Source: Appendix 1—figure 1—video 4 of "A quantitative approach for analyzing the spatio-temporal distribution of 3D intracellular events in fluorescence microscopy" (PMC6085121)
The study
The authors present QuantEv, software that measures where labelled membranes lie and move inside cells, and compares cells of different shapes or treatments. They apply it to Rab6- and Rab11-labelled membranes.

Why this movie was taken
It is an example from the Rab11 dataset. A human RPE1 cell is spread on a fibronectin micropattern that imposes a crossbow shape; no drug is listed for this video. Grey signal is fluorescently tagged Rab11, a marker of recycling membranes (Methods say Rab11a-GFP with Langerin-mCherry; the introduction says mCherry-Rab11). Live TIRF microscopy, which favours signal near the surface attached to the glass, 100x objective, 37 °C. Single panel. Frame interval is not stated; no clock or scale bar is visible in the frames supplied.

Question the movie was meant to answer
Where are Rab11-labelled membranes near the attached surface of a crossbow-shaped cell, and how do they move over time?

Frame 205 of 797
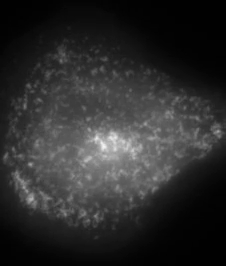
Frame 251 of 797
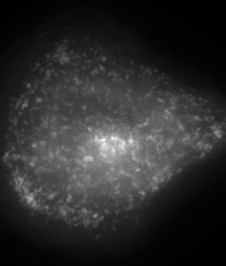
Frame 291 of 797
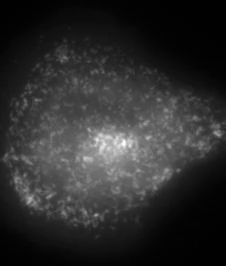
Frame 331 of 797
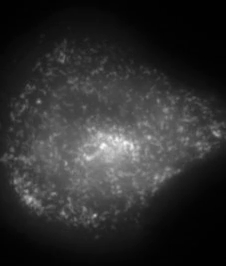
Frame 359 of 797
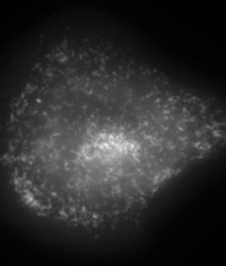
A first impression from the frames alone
One small site at the front-facing end hosts a succession of distinct Rab11 structures after about frame 205. Seen: a streak or oval (205-273), a bar and arm (291-331), a ring (342-359), a bright rod (455-478), a compact spot (501-503), a fork (569-579), a cluster (592-615), a ring (637-679) and a dense mass (774-797) all form at almost the same place. Earlier close-ups (1-182) show no comparably discrete element there. The notes describe each form separately. The added point is that they may belong to one lasting locus that appeared during the movie. Established: Rab11 membranes can gather at the centrosome and at mother centriole appendages. Inference: the locus may be a centriole, a microtubule-organising site or one persistent endosome that keeps changing shape. Chance reuse of a crowded area is the null explanation.

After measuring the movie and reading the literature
Recycling membranes take turns at one end
In one crossbow-shaped cell, the front end of the central cluster of Rab11-labelled recycling membranes becomes brighter, and at least three nearby membrane elements occupy it in turn, two of them drawing together once, instead of one structure simply changing shape.

Missing tests come first. There is no centrosome or microtubule label, no second colour and no comparable untreated crossbow movie, so an anchor, true membrane fusion and recurrence cannot be tested. Everything below is from one cell.

Rab11 marks membranes that return cargo to the cell surface. The first reader proposed that one small site at the front end of the central compartment appeared around frame 205 and then hosted a streak, rod, ring, fork and cluster.

The bright forms are real. Local contrast was 20-28 up to frame 200, about 42 by 221-240 and about 78 by 441-500, with frame-to-frame noise of 1.6. Drift, duplicate frames and saturation do not explain this. But a weaker peak was there from the start, so the end strengthened; nothing suddenly appeared.

Nor is it one small object. At least three elements take turns over an area about 10 pixels wide. The first is steady from about frame 197 to 365. The second brightens beside it; both are resolved in 3 of 10 sampled frames before the first is lost as a separate peak. The third drifts about 7.6 pixels toward the second. A dark gap separates them in 7 of 7 samples at 491-551 and is gone at 571. Thus 2 of 2 examined transitions involve separate elements, but only 1 of 3 elements was tracked moving in, and drawing together was seen once. Two peaks are resolved again at 653-749, which speaks against lasting fusion.

Several measurements speak against a special site. It tops the edge ranking only at high contrast (0.83 at the loosest threshold). A core site is almost equally sustained, and late gains of similar size occur in 3 of 3 other cells, though display scaling differs. Long-lived tracks are common: 46 of 727 here, and 45 of 468, 101 of 531 and 78 of 838 elsewhere. The front brightens mainly at frames 300-400, whereas the core dims mainly before 200, so transfer from the core is not shown. Approach of existing membrane to the glass remains a rival.

Figure 5a of the paper appears to show this cell with the front lobe, uncommented. Figures 5, 6 and Appendix 1-figure 1 and the reporting form were opened; Figures 7 and 8, pooled drug histograms, were read by caption and text only. Rab11 at the mother centriole and dynamic separate recycling elements are known. What is left is an ordinary sequence of remodelling in one cell, of low interest.

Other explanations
(1) One lasting anchor, such as a centriole, captures elements: about 10%. For: reuse of an area about 10 px wide. Against: no fixed centre; the manually marked compartment centre for what appears to be this cell is on the main mass, very roughly 29 px away. Not tested with labels. (2) One endosome changing shape: about 5% for the whole sequence; it fits A at about 197-360; coexisting peaks go against it. (3) Membranes already present come closer to the glass, or the cell tilts: about 15% as main cause. For: the weak early peak, B brightening nearly in place, and the authors' remark that most compartment membranes are not near the surface. Against: nearby cytoplasm is flat at 96-106 and C moves sideways. (4) Chance reuse of a crowded area with no further meaning: overlaps with the best explanation and is not excluded; no formal p value. (5) Drift, display or compression: under 5%. A slight 8/16-pixel block pattern exists, so straight lower and left borders and a thin vertical line near x 83 were not interpreted.

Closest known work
Nearest opened: the source, PMC6085121; same cell, front lobe visible in Figure 5a, but not followed in time. What is left as new is only the order of events in this one cell. PMC8933627 (opened): Rab11 endosomes organise at the mother centriole before abscission, and it cites interphase work; same idea of an anchor, but with centrosome labels. PMC11567898 (opened): separate tubulo-vesicular ARF1 compartments and Rab11 recycling endosomes seen live; same kind of dynamic elements, no lobe followed in a patterned cell. PMC9359993 and PMC2533098 (search abstracts only): kiss-and-run at sorting endosomes; myosin-Vb tethering of peripheral recycling endosomes.

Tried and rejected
Sudden appearance at frame 205: rejected. One object changing shape throughout: not supported. Core-to-front transfer, in my first draft as redistribution: withdrawn, the timing does not match. Unique persistence: rejected. Tracks of at least 100 kept frames: 46 of 727 here, 45 of 468, 101 of 531 and 78 of 838 in the other movies. These counts are whole-cell, with a separate threshold per movie; the Latrunculin movies also contain near-duplicate frames (96 and 133) that can lengthen tracks. Always-occupied sites near the compartment: 4 here including this one, 8 in the disk cell. Backward tracking of C before about 317 jumped between objects. Fixed-radius tracking hops from A to B, so track length is not proof of one object. The thresholded compartment reaches the front lobe in only some sampled frames (351, 401, 651, 751).

